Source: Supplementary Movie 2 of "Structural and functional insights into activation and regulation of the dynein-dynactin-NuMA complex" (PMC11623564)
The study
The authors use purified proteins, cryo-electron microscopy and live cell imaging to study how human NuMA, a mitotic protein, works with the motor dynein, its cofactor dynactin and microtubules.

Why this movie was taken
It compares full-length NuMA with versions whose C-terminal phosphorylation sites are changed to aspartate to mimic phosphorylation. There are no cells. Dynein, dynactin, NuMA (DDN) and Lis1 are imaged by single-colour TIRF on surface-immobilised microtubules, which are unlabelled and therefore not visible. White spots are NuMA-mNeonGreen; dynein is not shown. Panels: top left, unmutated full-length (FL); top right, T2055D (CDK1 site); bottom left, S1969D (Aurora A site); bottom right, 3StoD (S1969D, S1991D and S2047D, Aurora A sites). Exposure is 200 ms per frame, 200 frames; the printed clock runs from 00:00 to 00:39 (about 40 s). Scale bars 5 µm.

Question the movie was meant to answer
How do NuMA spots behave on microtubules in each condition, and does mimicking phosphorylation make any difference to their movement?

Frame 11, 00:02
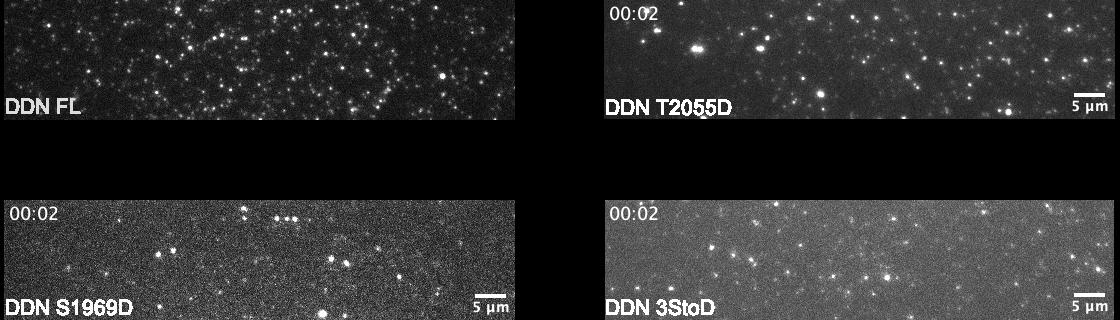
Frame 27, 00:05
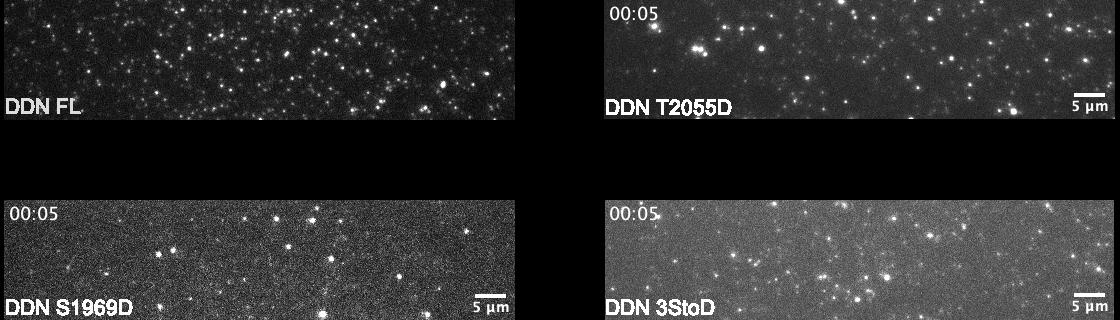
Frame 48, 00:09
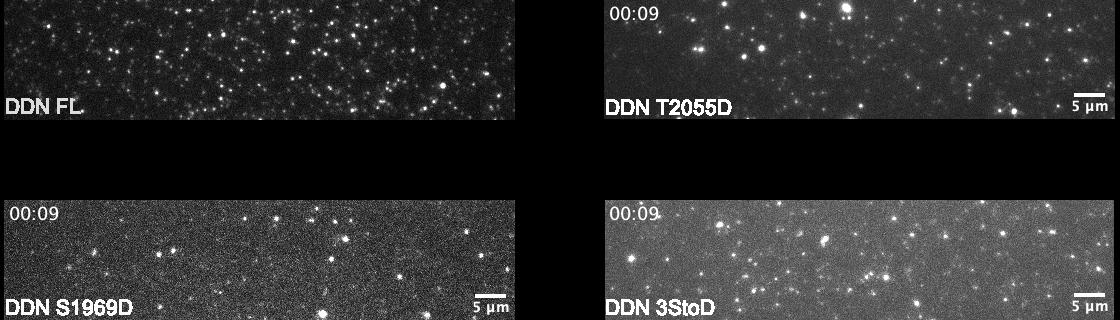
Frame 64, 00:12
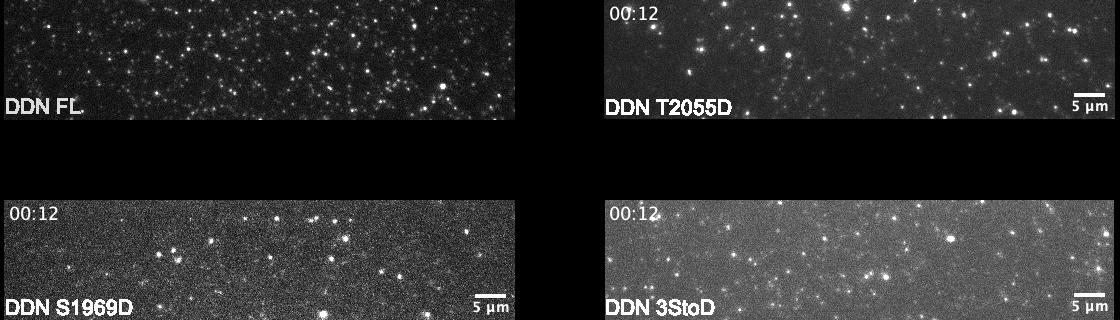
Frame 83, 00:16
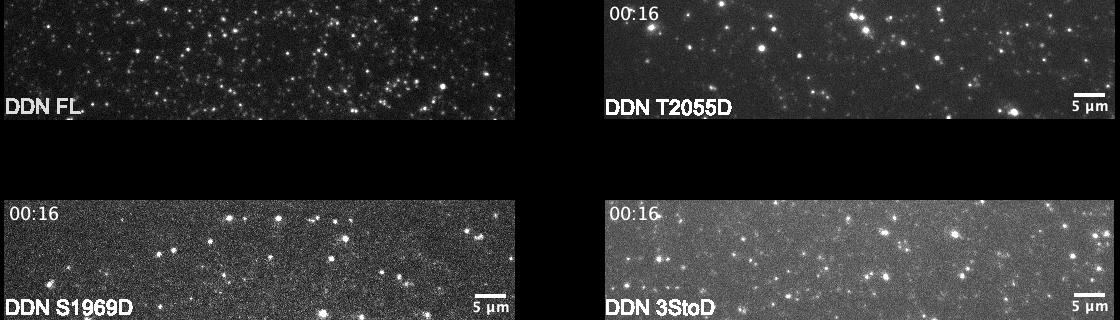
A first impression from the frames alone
The fastest runs should be smeared by a 200 ms exposure, yet bright moving NuMA assemblies look mostly compact. The notes trace phosphomimetic runs at 4-12 µm/s, with medians near 5 µm/s. If one frame really is one continuous 200 ms exposure, a complex at 5 µm/s should be drawn out over about 1 µm and one at 10 µm/s over about 2 µm, which is clearly longer than a diffraction-limited spot. In the sampled frames most bright T2055D and 3StoD spots look round. The mismatch suggests one of three things: the real frame interval is longer than the clock implies, so speeds are overestimated; successive complexes on one track are being linked as one; or the motion is made of jumps with rests. Each would change how the unexplained speed is read. The contact sheets are too coarse to measure smear, so this is a strong reason to check and not a result.

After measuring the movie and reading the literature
Fast spots stay round; movie clock looks wrong
In two of four panels, fast NuMA spots stay almost round because the camera collected light for only about a third of each frame-to-frame interval, so the printed clock probably makes these motors look faster than they are.

The question is whether NuMA complexes that seem to race along microtubules at 5-10 µm/s can do so without being drawn out during a 0.2 s exposure. One test cannot be run: there are no acquisition timestamps, so the frame interval itself is inferred.

The observation is right for T2055D and 3StoD. Fast runs are rows of separate compact spots. In 140 steadily moving spots on 30 tracks, sigma is 1.83 px along the microtubule and 1.66 px across it. At 11 px per frame it is 2.04 px along, where light collected throughout the interval would give 3.59 px. Of spots stepping more than 6.5 px, 0 of 43 reached full smear; among slower ones about 8 of 97 did. Light was collected for about 0.34 of each interval (0.30-0.39). The fit recovers synthetic smear and finds real, full smear in Movie 1's 1-705 panel (112 spots). S1969D and FL gave 13 and 7 spots, and S1969D pointed to full smear, so nothing is claimed for them.

Of the reader's three explanations, linking of different complexes and jumps with rests are unlikely: brightness is steady within tracks and steps are regular, although the linker favours regular steps. A longer interval fits best. Fig. 4g shows the same dashed runs, with a time bar implying about 0.40 s per row. Fig. 4h gives mean speeds of 1.1-1.4 µm/s and none above about 4, whereas the movie clock gives means of 3.2-4.3 (29 runs) and a maximum of 10.5 µm/s. An independent study found about 1.9 µm/s at 30 °C.

The speed comparison is weaker than it looks. In the 1-705 panel, where smear shows no gap, the same tracking still gives nearly twice the published speed. Part of the excess is therefore my selection of fast runs. The figure suggests 0.40 s and the smear about 0.6 s; I give only a range. A genuine 0.2 s interval with a shorter exposure is not excluded.

Movie 1 carries the same printed clock. Its 1-705 panel (21 tracks) is fully smeared and its 1-1699 panel (11 tracks) is not, at similar steps. By the clock they look equally fast, though the paper reports 1-1699 as slower. Different frame intervals in different panels would explain this, but it is one pair of panels.

What is seen is the small exposure fraction in two panels and the disagreement with Fig. 4. The interval and its cause are inferred. The biology is ordinary, and the paper's plotted velocities are not put in doubt by this result; speeds read from the movie clock are.

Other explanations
1. Correct 0.2 s interval but a true exposure of about 70 ms, with genuine speeds of 4-10 µm/s: about 12%. Smear cannot exclude it. Against it: stated 0.2 s exposure, Fig. 4g's time bar and Fig. 4h's speeds.
2. Different complexes linked as one: under 5%. Median step CV 0.13 over 31 tracks; SD of log brightness 0.14 within and 0.49 between 20 tracks. The linker itself demands fairly regular steps, so the CV is weaker evidence than the brightness and the isolated runs seen in checks.
3. Jumps with rests: under 5%. Spots would have to rest in step with the camera in every frame; random phase would give double spots and unequal steps. Double spots were not counted systematically.
4. Saturation hiding smear: under 5%. Both axes share it, synthetic saturated smear is recovered, and real smear is seen in Movie 1, though at smaller steps and in another dye.
5. Frames dropped in making the movie: cannot be told apart from a slow camera cycle; same effect on speed.

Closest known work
PMC11623564 (opened, source): same assay; Fig. 4h speeds of 1.1-1.4 µm/s disagree with the movie clock, and Fig. 4g's time bar implies about 0.40 s per row. This is the nearest result.
PMC11812572 (opened, passages): nearest independent study, NuMA-dynein-dynactin-Lis1; about 1.9 µm/s at 30 °C, 50 ms streams for velocity, acquisition rates stated separately for sequential multicolour imaging. It does not address smear or this movie.
PMC10632352 (opened for timing words only): nothing useful returned.
PMC12632838, PMC7466504: search entries on particle tracking (the first on motion blur), not opened.
Left as new: only the measured exposure fraction for these movie panels and the warning about their clock; no new biology.

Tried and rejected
Locating Fig. 4g's 3StoD kymograph in the movie: wrong-panel and time-reversed templates scored higher (0.86 and 0.79) than the real one (0.77), so no match is claimed. Movie 4 smear: 0.75, tracks mixed with near-static spots, discarded. S1969D and FL smear: too few spots. The first 1D width fit, affected by neighbours and saturation, was replaced by 2D fits. A pooled Movie 1 value of 1.01 hid opposite behaviours and was split by construct. Velocity matching as a measure of the interval was downgraded because it fails by nearly twofold in the 1-705 panel.

